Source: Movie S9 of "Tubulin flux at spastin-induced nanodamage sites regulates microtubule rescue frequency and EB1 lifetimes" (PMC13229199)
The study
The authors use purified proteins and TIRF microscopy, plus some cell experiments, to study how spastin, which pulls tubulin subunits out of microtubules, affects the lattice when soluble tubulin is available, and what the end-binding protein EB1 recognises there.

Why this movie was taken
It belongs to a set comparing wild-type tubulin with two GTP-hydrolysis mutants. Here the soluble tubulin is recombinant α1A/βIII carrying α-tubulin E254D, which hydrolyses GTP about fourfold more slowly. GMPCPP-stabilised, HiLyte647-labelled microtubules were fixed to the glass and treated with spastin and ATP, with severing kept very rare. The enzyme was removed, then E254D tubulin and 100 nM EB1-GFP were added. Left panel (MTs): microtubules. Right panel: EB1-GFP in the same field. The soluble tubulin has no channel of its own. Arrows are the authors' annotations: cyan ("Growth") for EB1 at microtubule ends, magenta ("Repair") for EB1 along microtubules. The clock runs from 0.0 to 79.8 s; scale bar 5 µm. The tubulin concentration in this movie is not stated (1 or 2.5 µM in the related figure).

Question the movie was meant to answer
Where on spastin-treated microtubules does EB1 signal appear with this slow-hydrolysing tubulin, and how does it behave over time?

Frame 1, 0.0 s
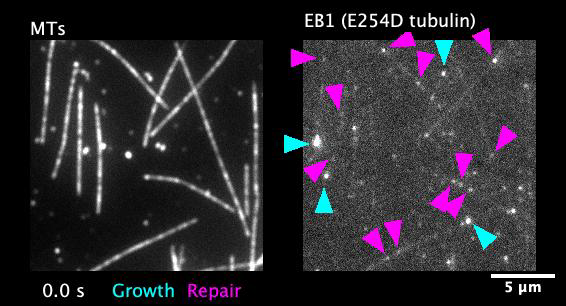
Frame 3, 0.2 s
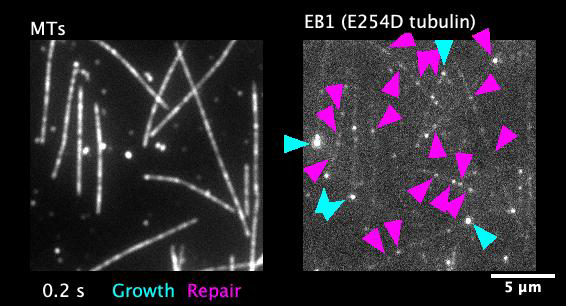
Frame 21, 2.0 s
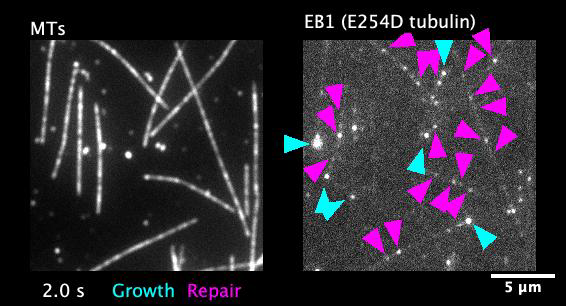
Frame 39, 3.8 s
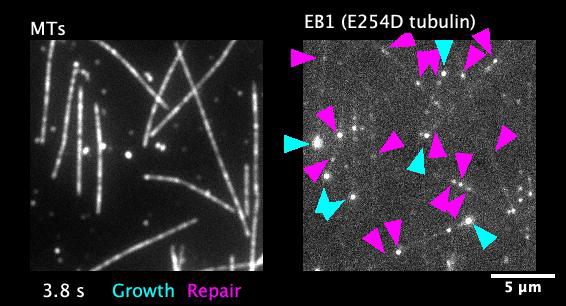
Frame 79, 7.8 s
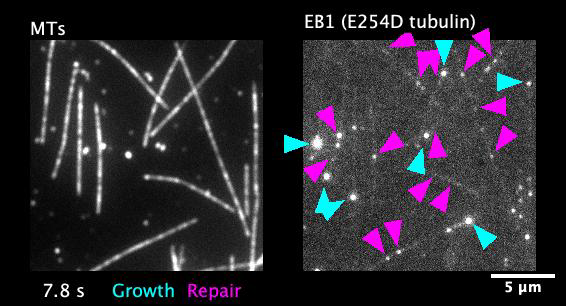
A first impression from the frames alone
An EB1 site inside an apparently continuous shaft travels along the axis, as if a repair front or hidden end were growing. Seen: EB1 stays near one shaft position for about 45 s, with dips and refills, then becomes steadier and lies about 0.25-0.3 µm farther up the shaft by the end. Most other shaft spots recur in place. Known: soluble dimers can extend protofilament ends, and EB1 favours fresh lattice. Inference: this may be directional repair, with exposed protofilament ends inside a long gap growing toward the far side and carrying an EB1 front. An ordinary tip growing over or beside a second microtubule would look the same. An internal moving front would mean that repair can be processive as well as spot filling. The shift is only a few pixels.

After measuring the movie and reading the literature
The moving mid-shaft spot is probably a growing tip
One EB1 spot that seems to travel inside an unbroken microtubule really does move about a quarter of a micrometre, but the microtubule picture is a single still and the EB1 channel shows no microtubule beyond the spot before it moves, so it is most likely an ordinary growing end.

One EB1 spot, on what looks like an unbroken microtubule, was proposed to be a repair front or hidden end advancing inside the shaft. Two tests that would settle this could not be run: no microtubule image was taken alongside the EB1 frames, and the tubulin is unlabelled. What follows rests on a single site.

The movement is real. The spot holds its place for about 45 s while its brightness falls and refills, then advances along the shaft. Net of drift it shifts 0.25 µm, whereas seven of eight fixed spots shift less than 1 px; the eighth lies beside a saturated growth site.

The unbroken shaft is probably not real. The left panel is one frozen image, and the Methods say positions came from a snapshot whose timing is not given. The EB1 channel offers a check, because EB1 faintly coats these microtubules. That faint line was measurable on 12 of 12 other shaft stretches during the first 44 s, but not above this spot, where the still shows label. Synthetic lines of the expected strength, added there and recompressed, remained visible at moderate to high quality. The check uses eight rows beside the arrow graphics, and after 44 s it is inconclusive. It therefore speaks to the starting state, not to the period of movement.

The best reading is an ordinary microtubule end, at about 75%. The authors' label says the same: cyan marks EB1 at ends. The displacement lies within the 0.055-0.272 µm of seven other end-like sites. How the piece beyond the spot was lost, whether by rare severing or detachment, is untested.

Three results sit less easily with this. By 40-48 s, seven of seven other end-like sites had moved 1.0-2.7 px and this one 0.2 px. Its brightness fell and refilled, while the plotted E254A end rises steadily and the E254D kymograph end stays bright. Three marked ends in S10 moved only 0.4-0.6 px, although saturation blunts that measure. A tip meeting a second microtubule or a short gap is not excluded; the label is too speckled to tell.

Neither S8 nor S10 gave a clean second case; two blended, unmarked sites in S10 shifted and were left unresolved. The nearest paper opened, PMC7018511, already shows E254D ends growing steadily with long bright EB comets, and PMC7280784 describes tubulin addition at partial protofilament ends within gaps. What remains is one pause of over 40 s before growth. A 640 nm image taken after the EB1 recording would decide: the prediction is no labelled shaft above the spot.

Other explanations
1) EB1 front filling a long gap inside a continuous shaft (the reader's idea), about 6%. Needs lattice beyond the spot; none seen at 0-44 s, inconclusive later. The pause-then-advance is compatible with it. 
2) Tip growing beside or towards a second microtubule, or across a short gap, about 14%. Label dips to 111 at y=74-75 from about 165, but falls to 72 at y=118 by speckle alone, so it cannot decide. Also needs a second lattice above. 
3) Two fixed patches filling unequally, about 3%. The centre shifts gradually for over 30 s and the trailing edge moves too; saturation limits this. 
4) Drift or focus, <1%: fixed spots drift about 0.7 px. 
5) Graphics or compression hiding a real upper line, within the uncertainty of 1 and 2: injected lines survive at qualities 75-90, and 7 of 7 measurable shafts near arrows keep theirs, some boosted by repair spots. The movie's true encoding history is unknown.

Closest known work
Nearest: PMC7018511 (opened at passages). E254D microtubules grow steadily from GMPCPP seeds with long bright EB3 comets and occasional split comets. Same: slow-hydrolysing ends growing with EB. Different: EB3, no spastin damage, higher tubulin. Left over here: one pause of over 40 s before growth, n = 1. 
PMC7280784 (opened at passages): CLASP promotes continuous tubulin addition at partial protofilament ends so lattice gaps fill; the published form of the directional-repair idea, with labelled tubulin and CLASP. 
PMC13229199 (source, opened): same assay, marks the site as an end. 
PMC7611741 and PMC10883673 were seen only as search results.

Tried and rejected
Label-step test by row fits: undecidable against speckle. First upper-shaft amplitude fits failed for lack of pixels, replaced by row profiles and injection. Automated upper-shaft value of -6.2 discarded as contaminated. One end-like comparator (left end3) discarded because its late fit failed. S10 track at (437,180), 5.35 px, discarded as a jump between neighbours: fixed-window fits there stay at 436.6-436.8, 179.6-180.2. Searches found no EB1 front travelling inside a continuous shaft; that is limited to titles and abstracts.

